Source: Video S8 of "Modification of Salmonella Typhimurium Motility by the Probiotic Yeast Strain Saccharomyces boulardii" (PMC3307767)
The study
The authors film Salmonella enterica serovar Typhimurium in dishes of human colonic T84 cells, with or without the yeast, and track individual bacteria by hand to measure their speed and the shape of their paths. They also measure invasion of the T84 cells.

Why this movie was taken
It shows a flagella-deficient mutant, strain M913 (fliGHI::Tn10), without yeast, for comparison with wild-type strain SL1344 and with M913 plus yeast, which are filmed separately. Sub-confluent, exponentially growing T84 cells were exposed to the bacteria (10^7 per dish) for 60 min at 37°C. Single panel, phase contrast, 40× objective, one focal plane; no fluorescent marker, so grey levels report only optical contrast. Only bacteria in the focal plane were tracked. The interval between images is given generally as about 0.1 s or less, but not exactly for this movie; no clock is printed. Scale bar 10 µm.

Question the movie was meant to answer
How do bacteria of this strain move, if at all, in the presence of T84 cells: at what speed and along what kind of path?

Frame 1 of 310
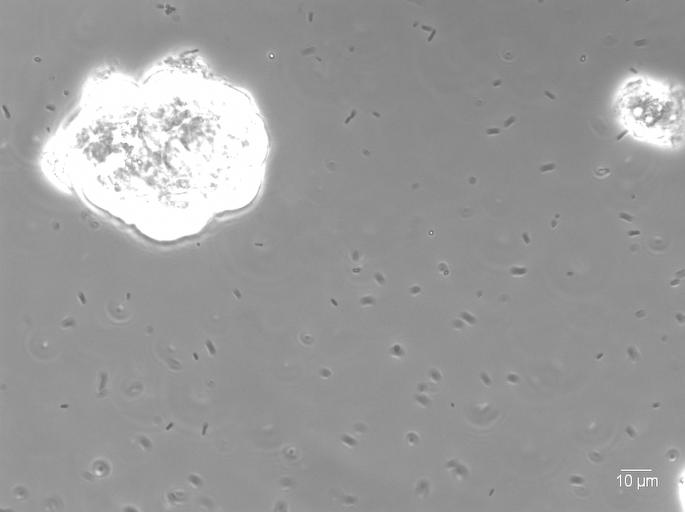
Two partners share this dish: human colonic T84 epithelial cells and rod-shaped Salmonella that cannot build working flagella. Wild-type Salmonella has several flagella around its body, turned by ion-driven rotary motors. When they bundle, the cell runs at tens of µm per second, and when motors reverse, it tumbles. In M913 the fliGHI disruption should remove FliG, the rotor protein on which torque acts, and FliH and FliI, which support export of flagellar subunits, so neither motor nor filament should be functional. Such bacteria should move only by Brownian jostling, sinking or fluid flow. Invasion by the SPI-1 secretion system does not itself need flagella, but swimming normally brings bacteria to the host surface. The movie tests what movement remains.

At the start, the T84 cells form a compact island about 70 µm across, with part of a smaller cell or group at the field edge; their thickness makes them very bright in phase. The bacteria are scattered through the open medium, mostly singly, some paired, perhaps after division. They point in many directions and lie at different depths, some sharp and others blurred or ringed, so many are probably suspended. A few rods touch the smaller T84 profile's outline, but one frame cannot distinguish adhesion from chance proximity, or show any motion.

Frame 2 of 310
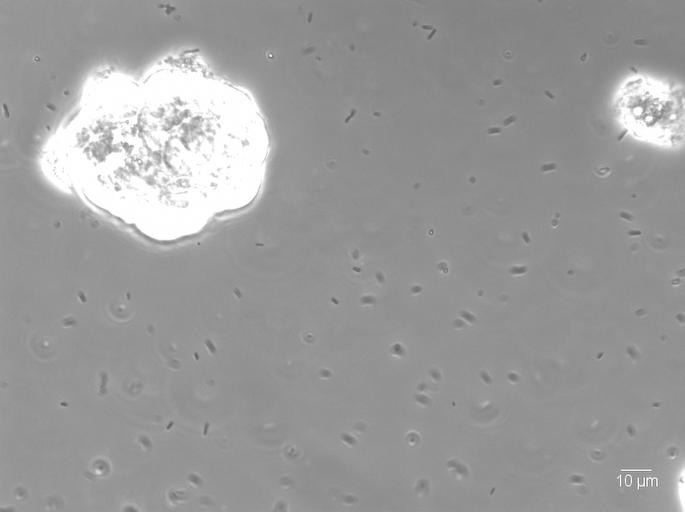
Over this one interval no tracked bacterium makes a swimming run. Neighbours keep nearly the same arrangement, and the typical displacement is about 0.35 µm, well below a body length. If the interval is near 0.1 s, a wild-type cell at tens of µm per second would have covered several micrometres.

What remains looks like thermal jostling. Above the smaller T84 profile, one suspended rod swings closer to horizontal and a bacterium seen nearly end-on changes outline, as expected when water molecules hit a micrometre-sized body that has no propulsion. For such a rod, diffusion predicts a few tenths of a micrometre in 0.1 s, so the size fits. The bacteria also share a shift of about 0.2 µm, but the anchored T84 island shifts almost as much, so most of it is the whole dish moving and not flow in the medium.

The rod at the lower edge of that T84 profile keeps its place and turns by about 9°. Many free bacteria travel as little, so this does not show adhesion. The T84 cells are otherwise unchanged, as expected over so short a time.

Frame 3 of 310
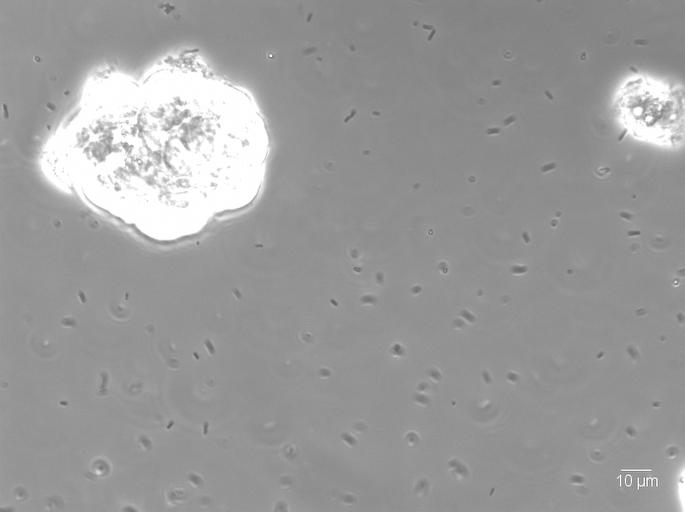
The bacteria are still only being jostled, and no followed bacterium starts a run. Most rods shift by about 0.1 to 0.4 µm, a small fraction of a body length, and near neighbours go different ways. Their average shift is only about 0.05 µm while the T84 island stays still, so flow is negligible over this single interval, though a slow drift could still be hidden beneath the random steps.

The clearest changes are in tilt and height. The bacterium touching the upper edge of the smaller T84 profile remains a short oblique rod, while one near the field margin gains a bright centre and another in the open medium turns from a dark spot into a faint ring. Each of these two has probably tipped or moved slightly in depth, as thermal motion would produce without motors.

The rod at that profile's lower edge keeps its position and turns by a further 7° or so in the same sense as before. It may be tethered, but many free rods moved equally little, so adhesion remains unproven. The T84 cells do not visibly change.

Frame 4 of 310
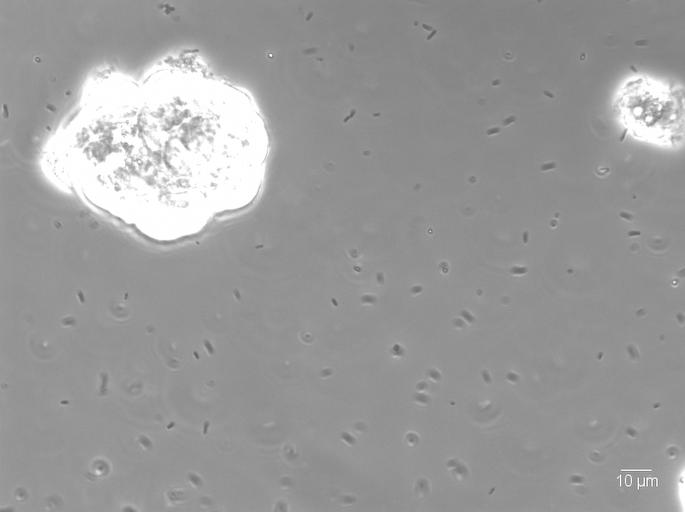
Brownian rotation is the clearest motion in this interval: the bacteria turn in place and none sets off on a run. In the open medium between the two T84 groups, one oblique rod swings to nearly upright, and another farther below steepens, while each stays within a fraction of a body length of where it was. If the interval is near 0.1 s, thermal rotation of a 2 µm rod should be roughly 20° per step, so no motor is needed. Rods below the large T84 island shift by only about half a micrometre or less, and not all in one direction.

The rod at the lower edge of the smaller T84 profile now pivots by roughly 10°, with its outer end swinging while the end next to the host cell barely moves. Attachment at one pole would do this, but free rods turn as much, so only a longer restriction would support adhesion. The T84 cells show no change.

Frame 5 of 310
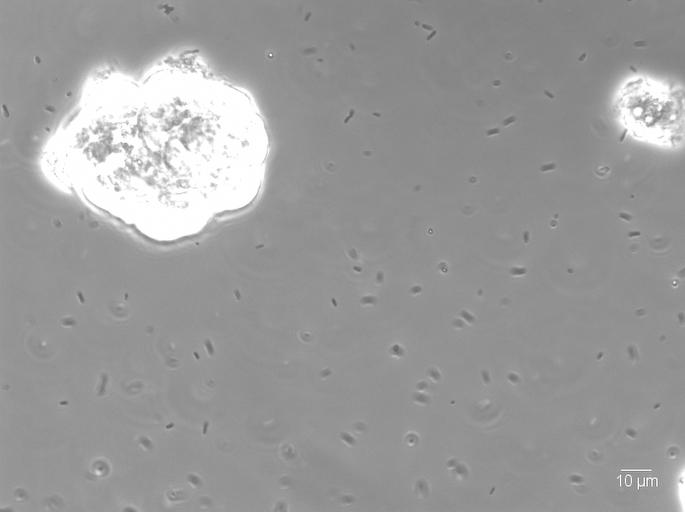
Thermal rotation is now tipping bacteria out of the vertical, and still none swims. One bacterium between the two T84 groups, near the smaller one, and another just outside the upper edge of the large island were seen nearly end-on, each as a ring with a bright centre. Both now show as short oblique rods, while their positions change by only a fraction of a micrometre. A third, in the open medium, loses its bright centre in the same way. Tilting probably explains this, though a slight change in depth could contribute. That individuals change while nearby rods keep their outlines argues against a focus shift of the whole field.

Rods just below the large island move by about 0.4 µm or less. The rod at the lower edge of the smaller T84 profile keeps its place and angle, so its earlier pivot has not continued; this fits a random fluctuation and leaves adhesion unresolved. The T84 cells do not visibly change.

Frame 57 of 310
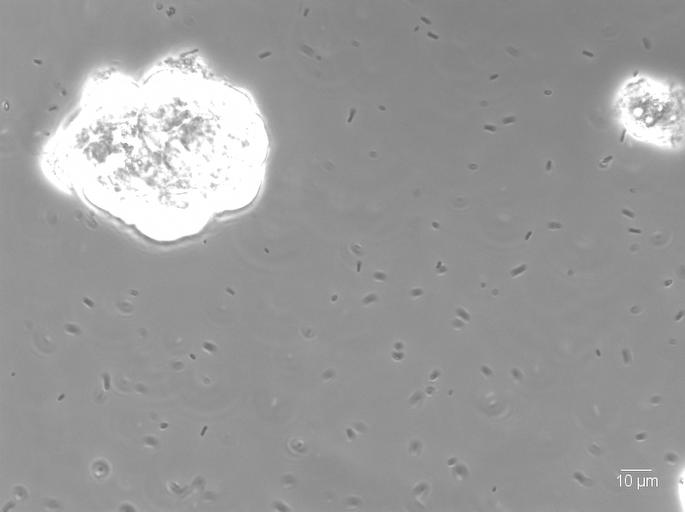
Random thermal motion dominates, but a slow shared drift now emerges. Over 52 intervals, perhaps about 5 s, about 110 focused bacteria end typically 1.6 µm from where they were, and nearly all within 3.5 µm. A wild-type swimmer could cover 100 µm or more, so this fits missing motor function. Averaged over all of them, they move about 0.6 µm toward the side of the field where the two T84 groups lie, while the T84 island stays put. Some strongly blurred bacteria slide about 7 µm the same way. Slow flow in the medium would do this, probably faster away from the focal plane.

In the open medium, one compact dark profile now resolves into two touching ones, probably a pair that tilted, since division takes far longer. Near the smaller T84 profile, one rod of a neighbouring pair rocks but keeps its midpoint almost fixed, so the dish may be holding it.

The rod at the lower edge of that T84 profile is still in place. It swings by about 25° and ends only 10° from its earlier angle, so tethering or steric hindrance by the host surface is possible. The rod at the upper edge has swung to the opposite slant, so it is not rigidly held. The T84 cells change little.

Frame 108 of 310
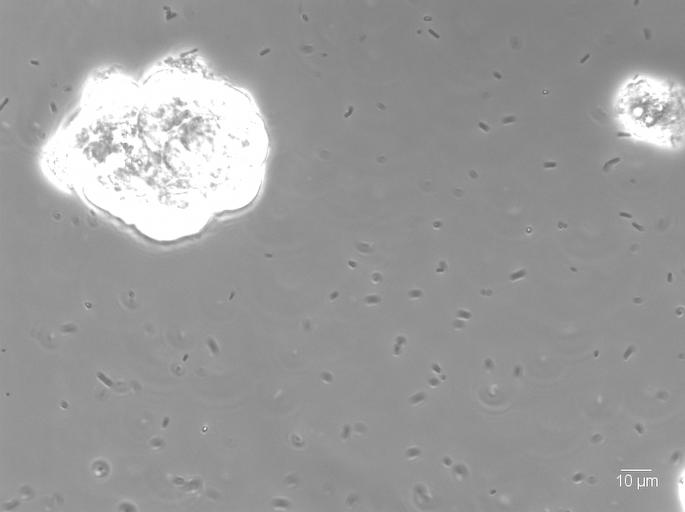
The bacteria still diffuse without swimming, on top of a slow drift. Over another 51 intervals, again perhaps 5 s, rods turn freely and end typically 1.5 µm away, with a shared shift of about 0.5 µm toward the T84 side of the field. Left of the smaller T84 profile, one rod has reversed its slant, and below it an upright rod now lies flat. An oblique rod in the open medium has tipped nearly end-on, becoming a bright-centred spot.

The rod at that profile's lower edge has swung by nearly 80°, although its midpoint has moved less than about 0.5 µm. This weakens my suggestion of firm tethering or strong hindrance: the end nearest the host has moved about 2 µm too, so a fixed polar attachment fits poorly. Loose contact or slow diffusion beside the host surface remains possible.

Just below, a rod and its blurred companion now appear as one bent, two-part profile, probably end-to-end cells turned into focus rather than new growth. Inside the smaller T84 profile, granules have shifted and a few dark bodies appear along its free margin, while the large island's granules barely move. Living organelle movement could explain this, as could a bacterium drifting over the cell.

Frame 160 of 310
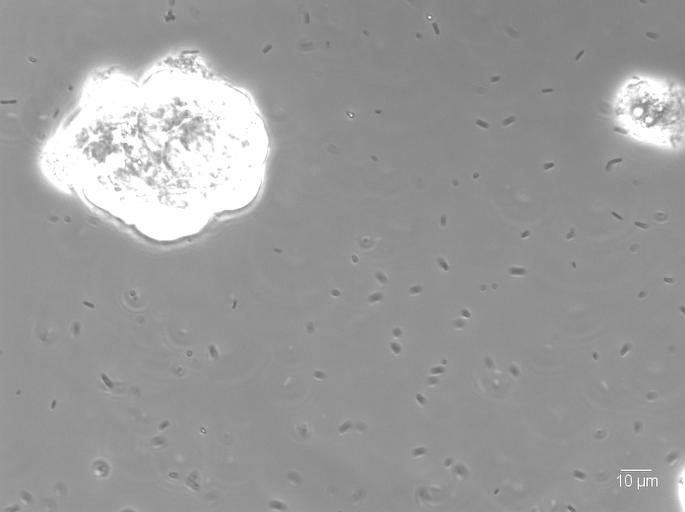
The bacteria keep diffusing without propulsion: over 52 more intervals, perhaps 5 s again, most end within about 0.3 to 3.5 µm of where they were, with the same shared shift of about 0.5 µm toward the T84 side. Two neighbours below the smaller T84 profile move apart, from about 5 to 8 µm, as independent thermal motion allows and flow alone would not.

Rods also tip both ways. Left of that profile, a probable end-on cell now lies flat, while a rod nearer the large island has become a bright-centred spot, which argues against a general focus shift.

The rod at the smaller profile's lower edge has moved nearly 2 µm along the host outline and tilted by roughly 20°. Free rods move as far, so this further weakens firm adhesion, though loose contact remains possible. Below it, the bent two-part profile stays together with a sharper angle, supporting two end-to-end cells, probably incompletely separated after division.

Within the smaller T84 profile the granules keep rearranging, and a small bright inclusion toward the field margin fades. The two larger inclusions stay, so a change of focus through the whole cell is less likely than local movement. The cell outline shows no ruffle I can recognise.

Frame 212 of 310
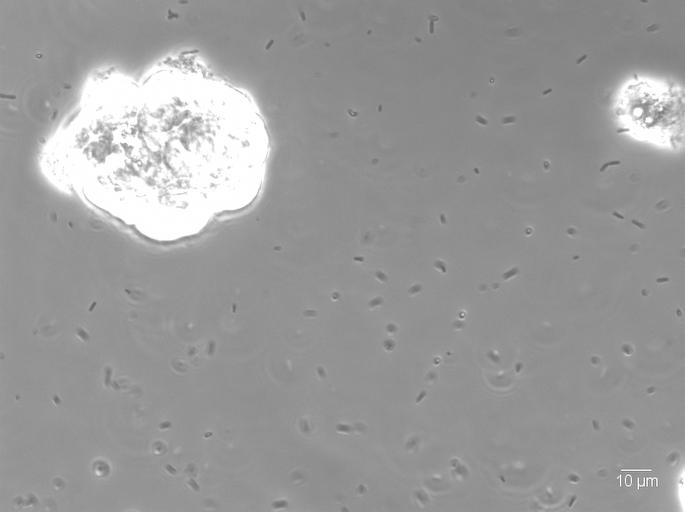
The bacteria are still passively diffusing. Over another 52 intervals, perhaps 5 s, most have moved about 0.3 to 3.5 µm, much the same as in the previous equal windows, so I see no sign of motility switching on near the T84 cells. The shared shift toward the T84 side is again about 0.7 µm, and strongly blurred bacteria slide several times farther the same way, which fits slow flow. In the open medium, three stacked neighbours spread out as the uppermost shifts by about 3 µm and the lowest by only about 1 µm, which fits independent jostling on top of that flow. Several oblique rods there now look end-on with bright centres, while an earlier ringed cell below the large island shows as a rod, so individual tipping explains this better than refocusing.

Beside the smaller T84 profile, the lower rod turns about 25° and the upper rod about 50°, each shifting under 1 µm. They linger near the surface but pivot freely, which suits loose contact or slow diffusion. The bent pair below moves about 1 µm together and its angle opens, probably because the junction between two incompletely separated cells flexes, though tilt could contribute. The smaller T84 profile's granules keep shifting, while the large island hardly changes.

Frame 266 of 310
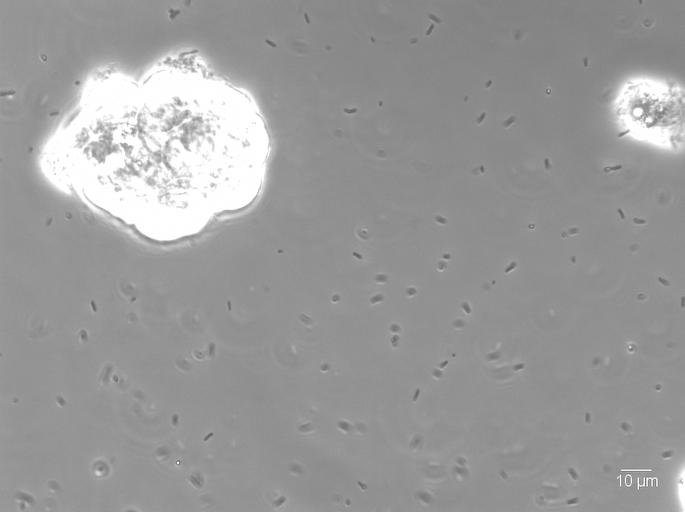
The bacteria remain passive: over another 54 intervals, perhaps about 5 s, most end about 0.3 to 3.5 µm away. The shared drift of the focused ones is weak in this window, though strongly blurred bacteria still slide about 6 to 9 µm toward the T84 side. Rods in the open medium still tip both ways. Near the smaller T84 profile, one rod has turned almost end-on into a small bright-centred spot, while a neighbour that was ringed now stands as an upright rod.

The two bacteria at that profile now differ. The upper one first turns to lie flat along the host outline, then slips inward over the cell's bright margin and fades almost from view. It has probably moved above the cell or out of the focal plane; the halo there could also hide it, and nothing here shows invasion. The lower rod stays, shifting about 1 µm and tilting by roughly 20°, so weak contact remains possible.

Below, one half of the bent pair has apparently tipped up, gaining a bright centre, while the other lies flat. That supports a flexible junction between two cells. The smaller T84 profile's granules continue to rearrange, with fine dark streaks toward the field margin, while the large island barely changes.

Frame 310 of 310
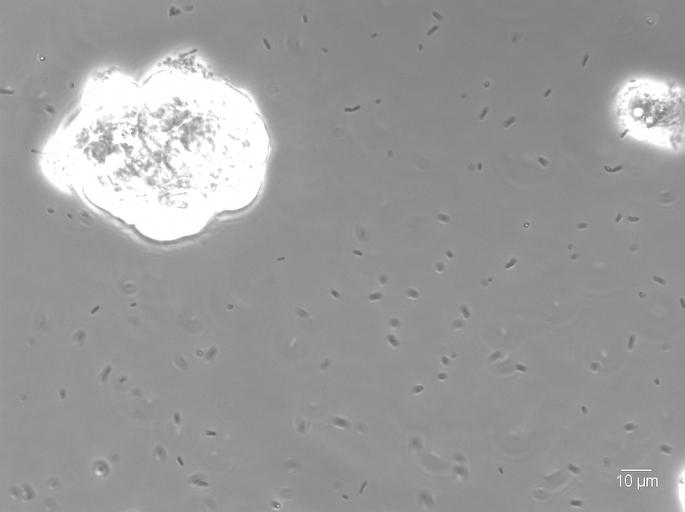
The bacteria end the movie as they began, diffusing without propulsion. Over 44 more intervals, perhaps 4 s, most end about 0.2 to 4 µm away, including a shared shift of about 0.5 µm toward the T84 side. One end-on cell in the open medium has tipped into an upright rod about 2 µm off, and the one left of the smaller T84 profile is now an oblique rod.

The lower rod at that profile pivots about 20° with its midpoint nearly still, so weak contact remains possible but unproven. A short dark streak is back at the upper edge; the rod I thought had moved over the cell has probably come back into view, or another has arrived. Two other rods have been held more firmly: one near that profile has rocked about a nearly fixed midpoint since the start, and a longer one on the large island's outer lobe has only wobbled by about 25°. Both halves of the bent pair are in focus again as a shallow curve, fitting a flexible junction.

So I see no swimming by M913, only short, random paths on a slow drift, as expected without working motors. Any speed measured between images would mainly reflect thermal steps and depend on the interval. The smaller T84 profile's interior has kept changing, but nothing shows that bacteria cause it.

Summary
The fliGHI disruption should deny M913 a working flagellar motor and filament, so only thermal motion, sinking or flow can move it near the T84 cells. At about 0.1 s per image, an upper estimate, the movie lasts about 30 s. In frames 1–5, rods pivoted and tipped while shifting by fractions of a micrometre. Over each later window (frames 57–310; about 5 s), bacteria typically moved 1.5 µm, rarely more than 4 µm, without swimming.

A slow drift is superimposed across the whole field, toward the side where the two T84 groups lie. Focused bacteria drifted about 2 µm in the whole movie while the T84 island stayed still; strongly blurred ones moved 12–16 µm per 100 images the same way. Slow flow is therefore probable.

A rod stayed within about 1–2 µm at the smaller T84 profile throughout but pivoted through about 120°, so firm adhesion is unproven. Another slipped over that profile's margin, faded from view by frame 266, and it or another reappeared by frame 310. The large island barely changed, while the smaller profile's interior rearranged from about frame 108 onward.

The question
The movie answers this. M913 bacteria do not swim: no tracked bacterium makes a run. Their paths are random walks: with the drift removed, mean squared displacement grows in proportion to time, by about 0.063 µm² per image. Over the whole movie the middle half of bacteria ended about 2.5–6 µm from their start, including drift of about 0.07 µm/s (focused) and up to about 1.2–1.6 µm/s (blurred) if images are 0.1 s apart.

Exact speed remains unsettled because the interval is uncertain. A median step of 0.27 µm per image would read as 2.7 µm/s at 0.1 s, yet it is thermal jostling plus measurement error. The study's wild-type film of T84 cells, filmed separately, shows long straight runs absent here. This movie alone still cannot show that losing flagella causes the immobility. In HeLa cells, non-motile Salmonella mutants docked poorly (PMC3406100), so rare contact here would be expected.

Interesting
1. Blurred bacteria drift many times faster than focused ones, across the field (frames 1–310). This could be shear, with slower flow near the dish floor. I am fairly sure of the shared drift, less of its cause. Tracking beads or killed M913 at several heights would test it.

2. Diffusion is about one third of what I estimate for a free 2 µm rod if images are 0.1 s apart (about 0.16 against 0.47 µm²/s). Nearness to the dish floor could slow it, or the interval may be shorter. I am sure of the value per image, not of its cause. Timed tracking at several heights would separate these.

3. A few bacteria are held. One rod near the smaller T84 profile ended within about 0.15 µm of its start while rocking by about 45°, and a longer rod-shaped body, perhaps two cells or a host projection, stayed on the large island's outer lobe. Adhesins, which do not need flagella, could hold them; I am sure they stay, not why. Gentle flow, with and without fimbrial mutants, would test it.

4. The smaller T84 profile's interior rearranges: a small bright inclusion fades by frame 160 and dark streaks appear by frame 266. Organelle movement, local depth change or bacteria above the cell could explain this. I am fairly sure of the change, but not its cause. Labelled organelles and bacteria in z-stacks, with uninfected controls, would test it.

